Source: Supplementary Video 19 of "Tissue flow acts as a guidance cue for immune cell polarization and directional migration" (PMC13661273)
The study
The authors culture pieces of Xenopus laevis embryo, the anterior ventral blood island (aVBI), on fibronectin-coated dishes and film how embryonic myeloid (EM) cells, the first immune cells, move. An explant contains mesoderm, which holds the EM cell precursors, and an overlying ectoderm layer. The authors ask what the surrounding tissue and the substrate contribute to EM cell movement.

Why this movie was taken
It is one of the tests concerning the fibronectin under the explant. An aVBI explant sits on a surface coated with rhodamine-labelled fibronectin (red; brighter spots look orange to yellow). Labelled EM cells are cyan. No other treatment is described. The left panel is the wider view; the right panel appears to be a magnified part of it, but its exact position is not stated. The printed clock runs from 0 to 1200 min over 241 frames, about 5 min apart. Scale bar 50 µm (left panel).

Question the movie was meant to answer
Does the labelled fibronectin coating change in appearance or arrangement during culture, and if so, where, and how does this relate to the EM cells?

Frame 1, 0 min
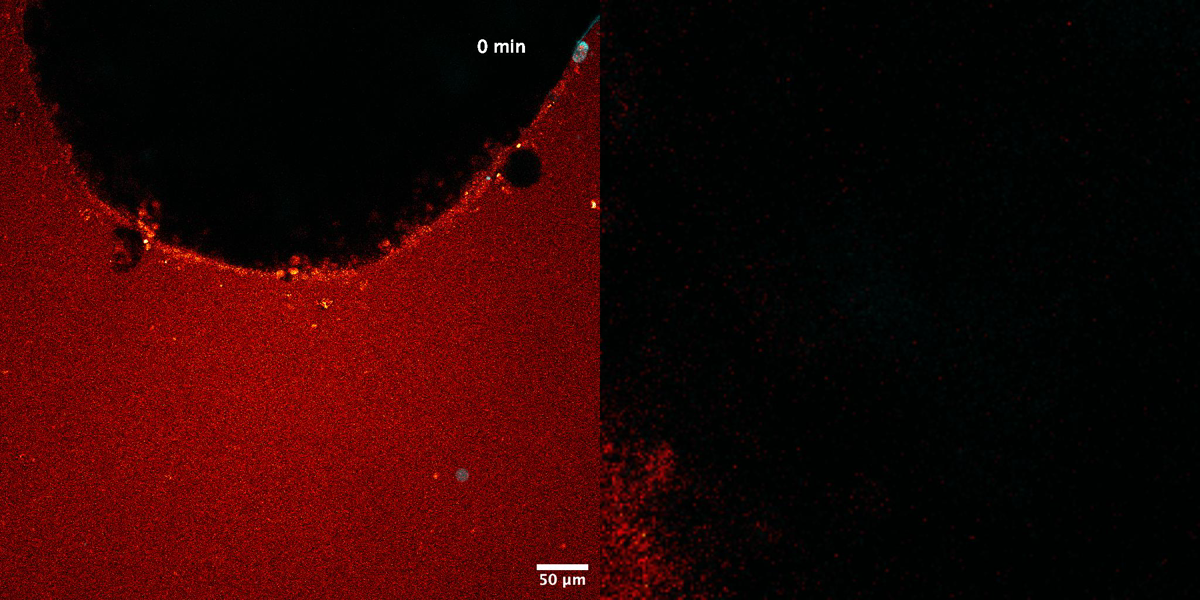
The explant is a living sheet cut from the ventral side of a Xenopus embryo: mesoderm containing the precursors of embryonic myeloid (EM) cells, covered by ectoderm. In the embryo, EM cells leave this region and disperse as the first immune cells. In other systems, cells grip fibronectin through integrins, and actomyosin pulling can stretch the dimers into fibrils, while proteases or endocytosis can remove them. The experiment asks whether the explant alters its labelled coating in any such way, and whether EM cells move where it does.

At the start, the tissue has not visibly spread, and its rounded margin is smooth. The open coating is nearly uniform and finely grained, with no fibrils, so fibronectin appears adsorbed but not organised by cells. Brighter fibronectin lines the margin, with a few clumps, probably from accumulation or sticking to cell surfaces and debris. Beneath the explant the signal is almost absent, and rounded bodies at the edge, probably loose cells, also look dark. Such early darkness need not mean degradation: tissue may exclude labelled protein or lie out of the focal plane. EM label is sparse: a rounded cell at the margin, probably another outside, and only faint haze within, so dispersal has barely begun.

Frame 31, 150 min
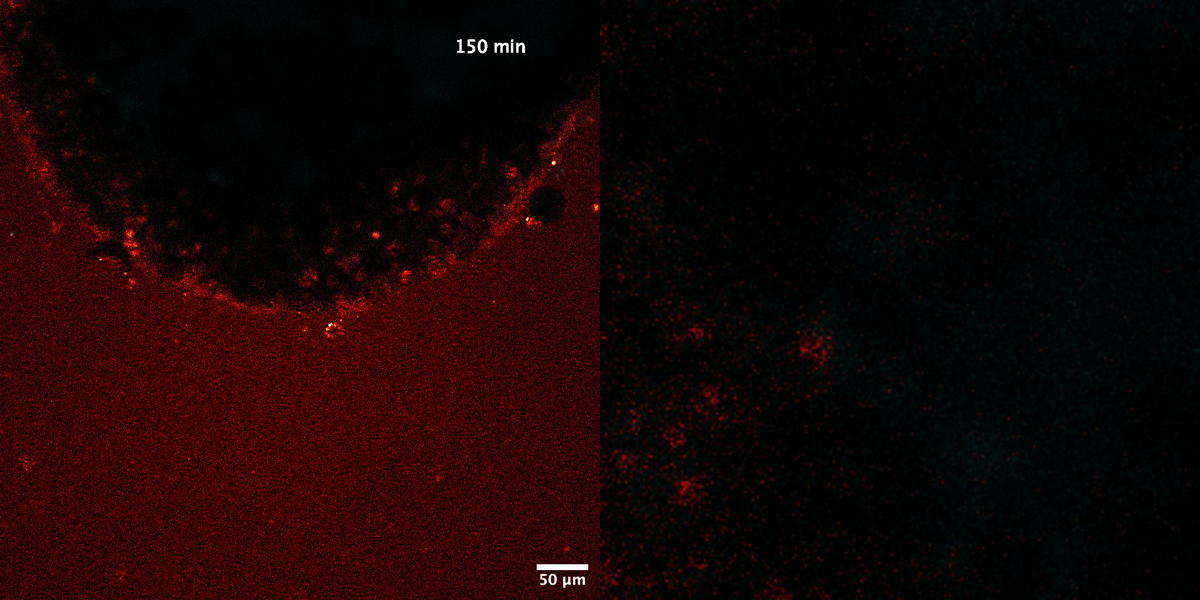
The explant is now attaching and spreading: its margin advances roughly 30–35 µm over 150 min while fixed specks in the coating stay put, so this is tissue movement rather than stage drift. Marginal cells probably pull the sheet outward by gripping fibronectin through integrins.

Behind the edge, the tissue gains a widening band of cell-sized patches of labelled fibronectin, building gradually and reaching farther inward. These patches probably reflect protein collected on or taken up by cells, though the tissue flattening toward the focal plane could also reveal them. The granular clump just outside is carried ahead of the margin and now forms a small ring, perhaps around a cell. No fibrils are visible.

The open coating dims evenly, mostly in the first 50 min, including far from tissue, which favours bleaching or loss of loose protein over local degradation. EM cells show no dispersal yet: the labelled marginal cell leaves view, and only diffuse label remains deeper in the explant.

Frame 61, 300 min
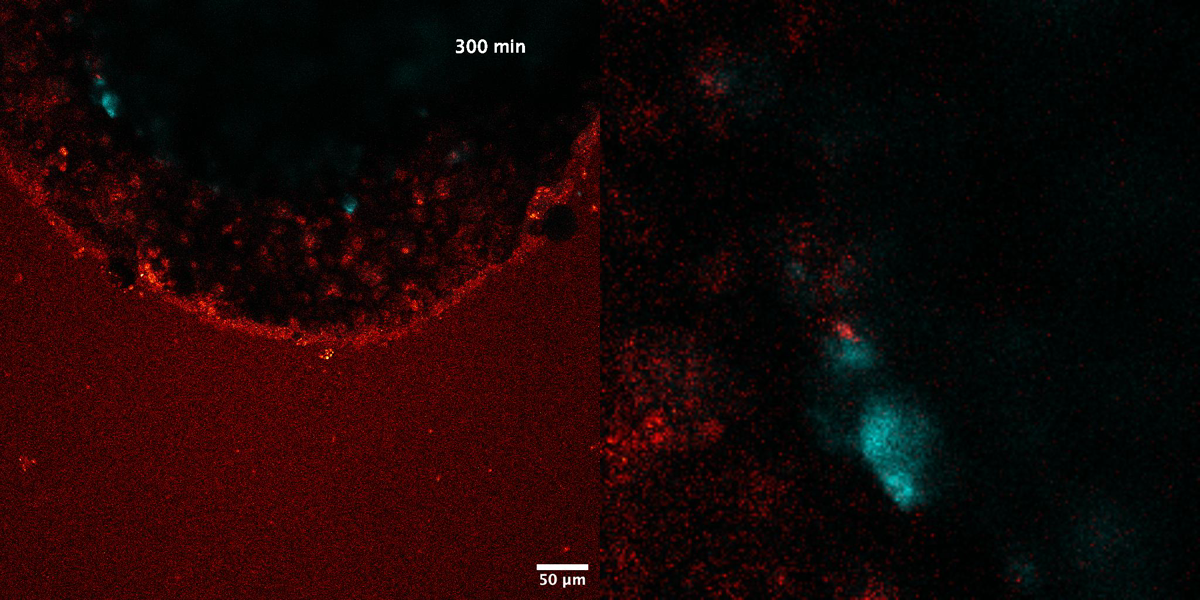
EM cells now come into view at the inner border of the fibronectin-patched band. From about 175 min, faint label sharpens into a short chain near one flank, and by 300 min the largest cell is elongated. A second cell or group appears farther round the same border. The chain shifts only slightly outward, so EM cells are mainly settling or descending toward the substrate plane rather than dispersing. A small fibronectin patch abuts one EM cell, perhaps held or taken up by it, or on a neighbour.

The sheet advances roughly another 30 µm and its rim gathers into a more continuous fibronectin-rich belt. Ground that carried even coating at 150 min is now patchy and dark just behind that belt, while open coating stays even. This weakens simple tissue exclusion as the explanation there and suggests that spreading cells strip, collect or internalise fibronectin. Proteolysis remains possible. EM cells lie behind this zone, so they probably did not create it.

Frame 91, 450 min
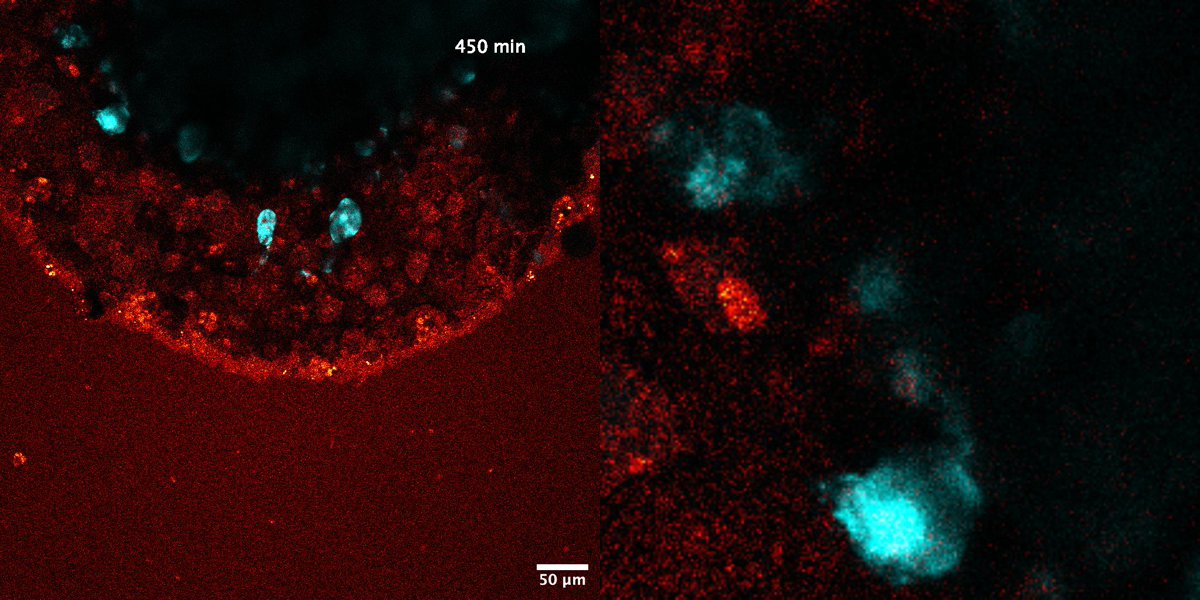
EM cells are now arriving in the imaged plane all along the inner border of the fibronectin-bearing band. Two brightly labelled cells or small clusters sharpen at the front of this arc from about 350 min, and then shift outward by only some 10–15 µm. Both are elongated along the radial axis, with small labelled pieces toward the margin that may be protrusions or fragments. The flank cell broadens and changes shape but stays near its place. This looks like early adhesion and shape exploration rather than sustained migration.

The sheet advances another 35 µm or so. Behind its belt, much of the dark ground refills with rounded, cell-sized fibronectin-channel signal, which favours protein on or inside unlabelled cells, although yolk autofluorescence could contribute. The patch that abutted the EM cell separates from it and compacts into two bright bodies, so it probably belonged to neighbours. No fibrils or EM-cell tracks appear, and the open coating stays even, so the remodelling still follows the spreading tissue.

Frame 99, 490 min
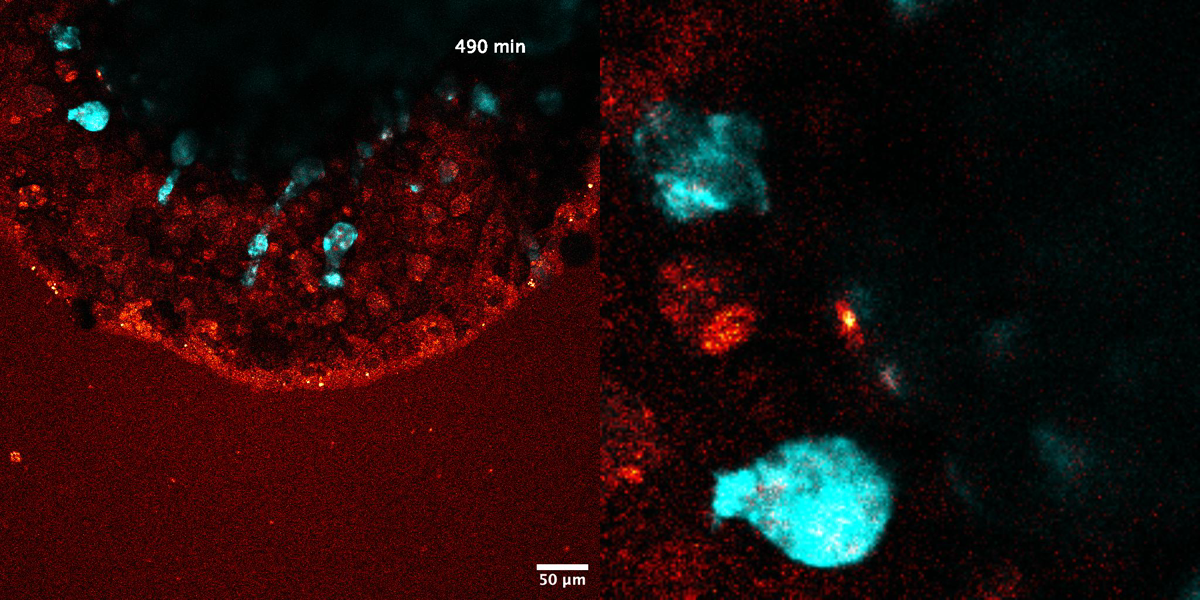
EM cells now begin directed migration: several polarise toward the explant margin at about the same time. The flank cell extends a pointed protrusion within 5 min, lengthens it, and its body follows into a cone; the tip then shortens and a broad, blunt front replaces it. Its body advances about 18 µm in 40 min, while the nearby pair of fibronectin-bearing bodies shifts much less and the sheet edge moves less than 10 µm. The cell is therefore migrating actively, probably by actin protrusion and actomyosin pulling, rather than being carried.

The two leading EM cells or clusters stretch radially, with bright label gathering at the outer ends, and further elongated cells emerge along the inner border. A compact fibronectin patch brightens from about 475 min beside a faintly EM-labelled body; uptake, accumulation or movement into focus could explain it. The flank cell leaves no distinct track, so fibronectin clearance by EM cells is still not evident.

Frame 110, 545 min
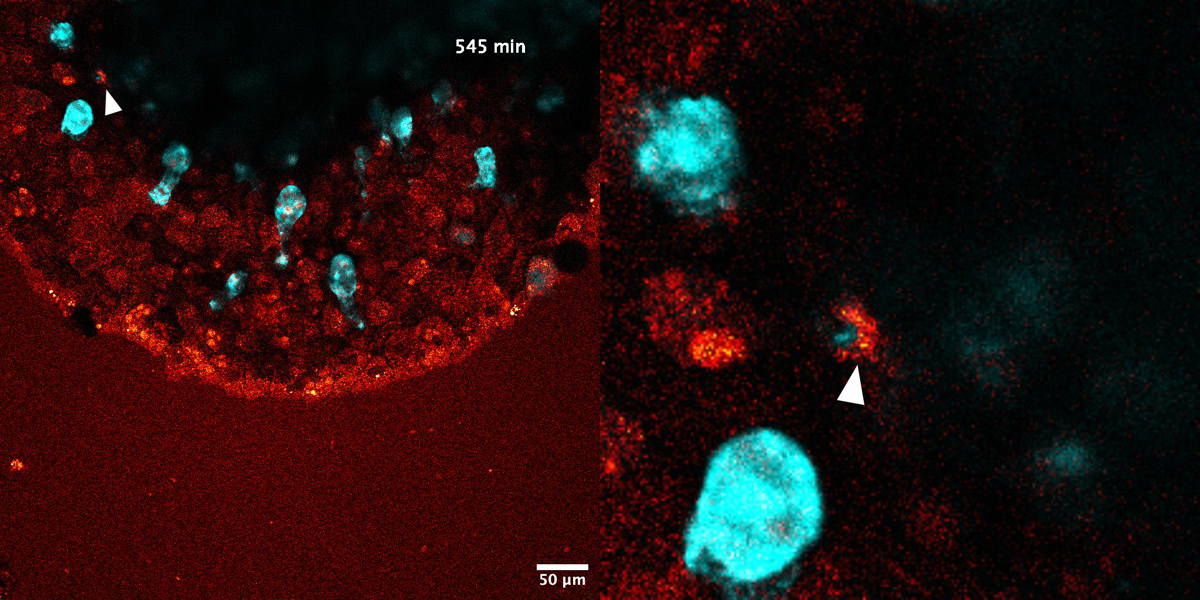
EM cells now migrate toward the margin along most of the arc, with narrow labelled processes ahead of several bodies. One cell travels about 60 µm in 55 min and two leading cells about 40 µm, while the sheet edge gains only 5–10 µm, so most of this is the cells' own motility. The flank cell is slower, about 12 µm: it pulls in its narrow lobe, forms a broad, ruffled front, rounds up, then turns, probably as it probes for adhesion.

Beside it, the arrowed fibronectin patch broadens and brightens by 510 min and stays bright until 535 min. EM label then appears on its marginal side, and by 545 min the fibronectin is dimmer and forms a crescent around that label. An EM-cell process is probably pressing into, pulling or engulfing the deposit, though focal drift could also dim it. This is the closest link so far between EM-cell activity and fibronectin rearrangement, but it shows neither fibrils nor degradation, and the open coating remains even.

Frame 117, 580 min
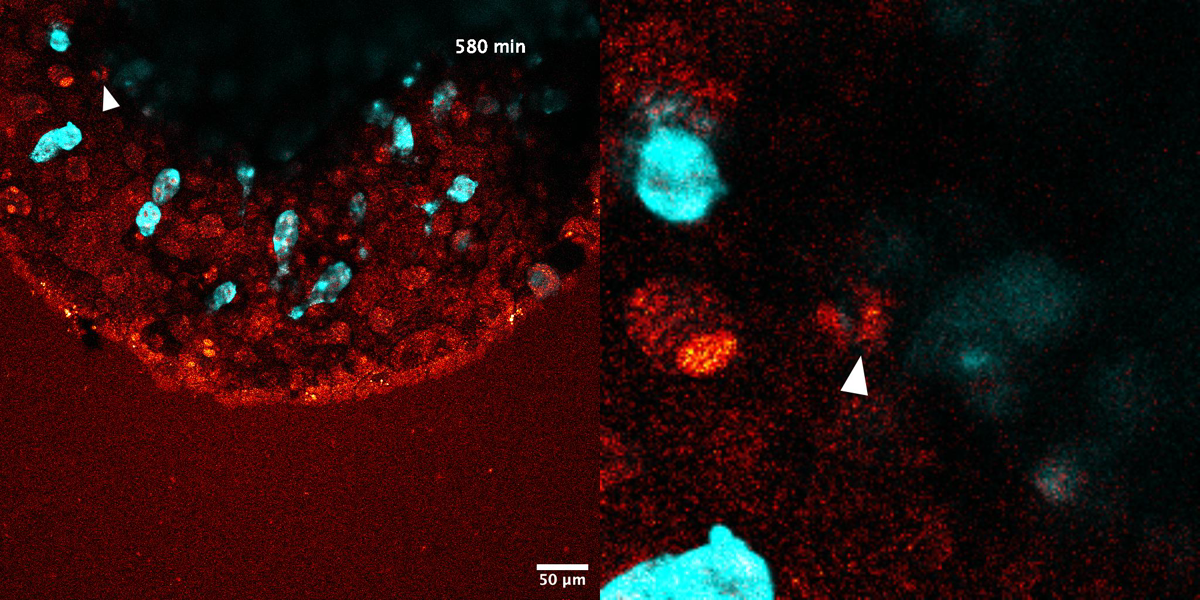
An EM-cell process is probably working the arrowed fibronectin deposit, which spreads into weaker lobes rather than disappearing. The crescent brightens at 550 min, condenses into a compact spot by 555 min as its EM label fades, then opens into two weak lobes by 580 min. Its peak falls by about 30%, but its area changes little and its summed signal drops only by about a fifth. Fibronectin bodies about 25 µm away stay bright, so general focal drift or bleaching is less likely. Pulling apart or a local change in depth fits best, though uptake or proteolysis of a small part is not excluded. Another labelled process appears alongside from 550 min and is no longer distinct by 580 min, while a faint EM-cell body deeper in the tissue enlarges.

The flank cell now migrates faster, roughly 25–30 µm: it pushes a narrow front outward that swells into a lobe, then blebs at its rear as its body follows. Another cell forms a similar dumbbell, suggesting that both squeeze between neighbours. One leading cell rounds up and extends sideways along the margin. The sheet barely spreads, and neither fibrils nor cleared tracks appear.

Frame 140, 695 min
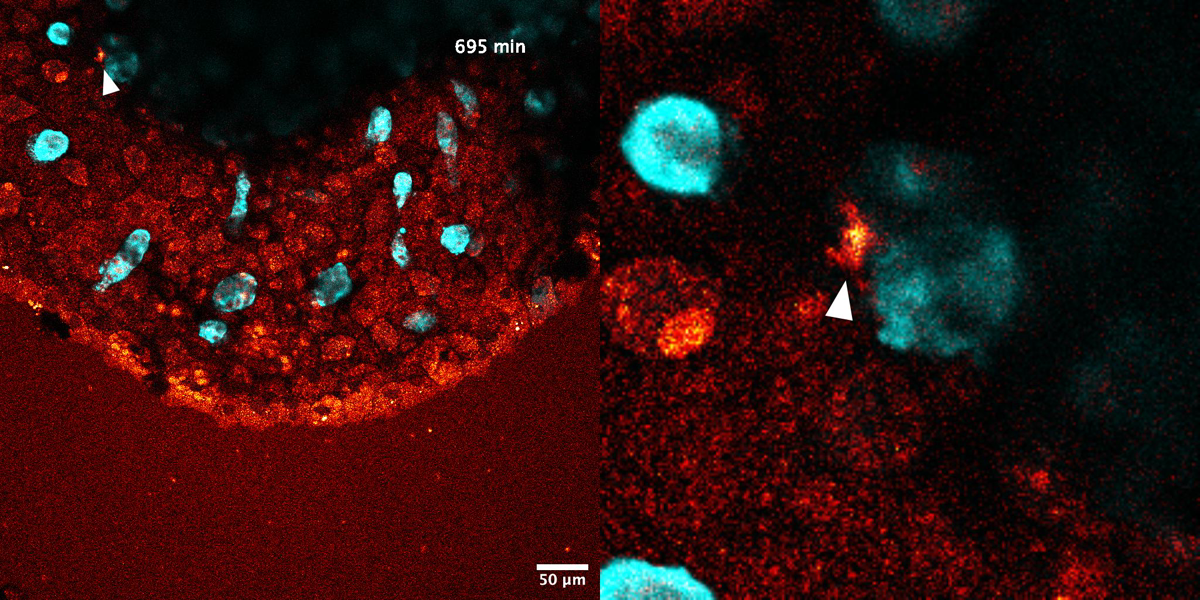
A faint EM cell is now probably gathering the arrowed fibronectin deposit. Its two weak lobes persist to about 600 min, brighten by 620 min as the EM cell widens against them, join into a streak along its flank by 640 min, and compact into an intense, short-armed clump by 695 min. The recovery argues against digestion: much of the dimming before it was probably dispersal or defocus.

The clump moves roughly 15–20 µm deeper into the tissue, while the neighbouring fibronectin body moves about 5 µm and stays similarly bright, so whole-tissue drift explains only part of this. Label on its marginal side around 640–660 min suggests a process reaching past it, consistent with integrin-based pulling. The cell also enters focus, so some brightening may be optical, and a streak this short is not clear evidence of fibrils.

Elsewhere, EM cells keep migrating in stretched, dumbbell shapes, though the flank cell rounds up and stalls. The sheet edge gains 15–20 µm. Mid-sheet tissue now gives slightly more fibronectin-channel signal than the open coating (about 1.1 times, from 0.9), so protein is probably concentrated on or in its cells, although autofluorescence could contribute. The open coating stays even but brightens by about 15% everywhere, probably an optical change, and no cleared tracks appear.

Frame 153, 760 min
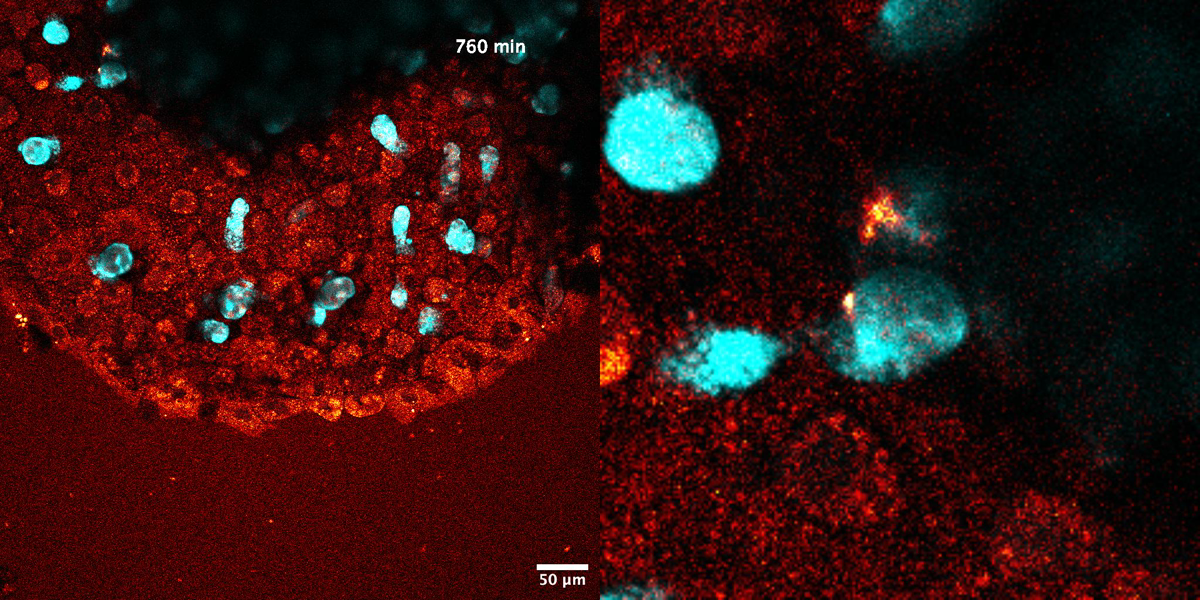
An EM cell is now apparently pulling the fibronectin clump into a strand until it divides, the clearest sign yet that EM cells deform the labelled protein. A lobe of the cell touches the clump by 715 min, where both labels overlap. By 740–750 min, fibronectin runs as a thin line, roughly 25 µm long, down the cell's flank. By 760 min it ends as a clump on a fainter EM-labelled body deeper in the tissue and a small bright spot on the cell itself, about 20 µm apart.

As the strand thins, the cell seems to extend a faint process from about 740 min, which swells into a bright lobe on a narrow tether, although a second cell entering focus is possible. Traction through integrins probably stretched the deposit; a fold of membrane-bound protein or partial uptake remains possible, and fibril assembly is unproven.

The flank cell stays rounded, another leading cell shortens, and the open coating remains even.

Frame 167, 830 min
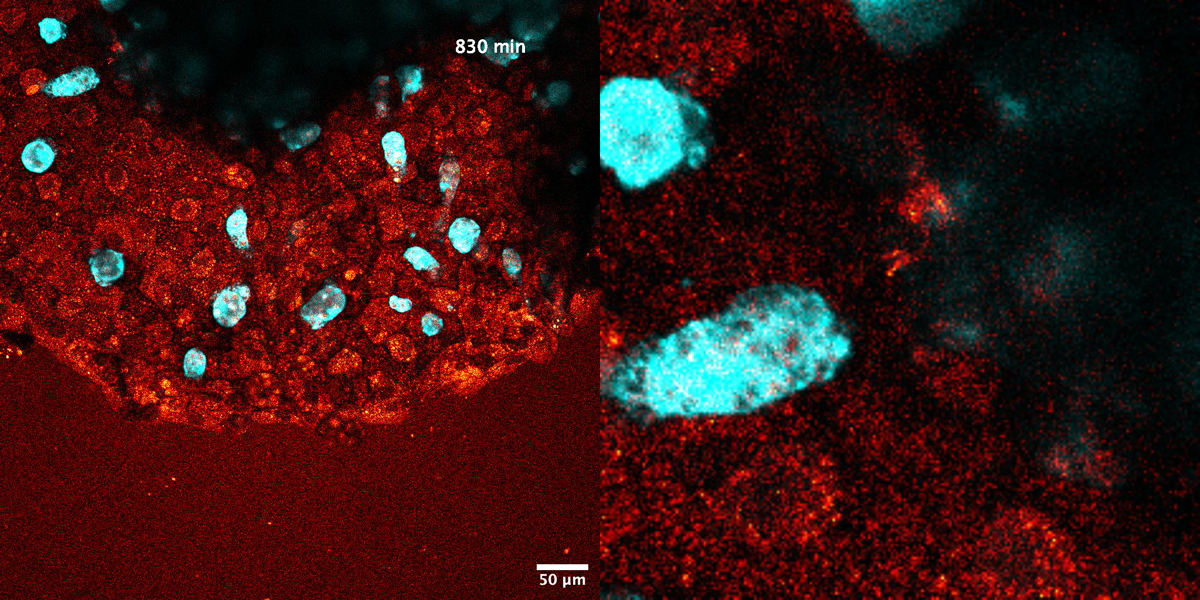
The EM cell that appeared to be drawing out the fibronectin parts from its front lobe, leaves the deposit behind and resumes migration. The lobe, about 20 µm across, separates as its tether thins at about 770 min, passes over a fibronectin-bearing neighbour and lies nearly 50 µm farther along by 785 min; it then shrinks and is lost from view by about 820 min. It may be a detached cell fragment, or a small second cell that left the focal plane. From 775–780 min the cell pushes a new lobe along the same path, and by 795 min it is one tapered mass. Its body ends up about 35–40 µm farther along, probably driven by contraction behind an anchored front. Dark internal vacuoles, some with weak fibronectin-channel signal, could reflect uptake or yolk.

The deposit reorganises again. The bright spot on the departing cell fades by 770–775 min, but by 785 min the remaining clump extends a new strand, which becomes thin and branched by 805 min. The departing cell no longer clearly touches it, so its traction alone is unlikely to explain this shape; a fainter EM body alongside may be pulling. Strand and body then fade together, favouring movement out of focus over digestion.

One leading cell advances roughly 35 µm while the sheet edge barely moves. The open coating stays even, without cleared tracks.

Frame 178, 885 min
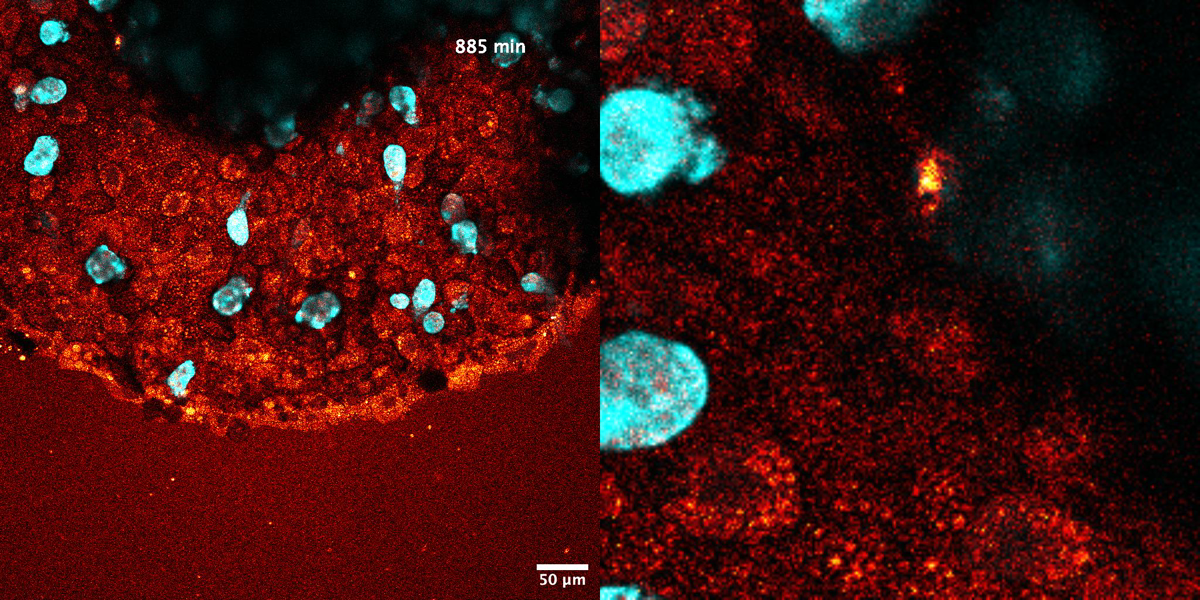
The fibronectin deposit is probably stretched once more by the faint EM cell beside it, then gathered back into a compact body. By 840 min it forms a thin strand, roughly 40 µm long, whose lower half curves along that cell's edge. By 850 min the strand is lost, and by 875 min the deposit is a small, very bright spot that then dims slightly. This looks like traction followed by release or recoil, although uptake or a turn of the strand out of focus could look similar. The reappearing strand supports focus loss, not digestion, in the earlier fading. It is too short-lived to count as stable fibril assembly.

The departing EM cell rounds up by 860 min yet shifts about 30 µm over the interval, while the flank cell blebs and sends out short protrusions but stays put. Another EM cell moves some 30 µm toward the margin, and a leader advances about 20 µm, mostly after 875 min. The edge gains only about 5 µm, and the open coating stays even, without cleared tracks.

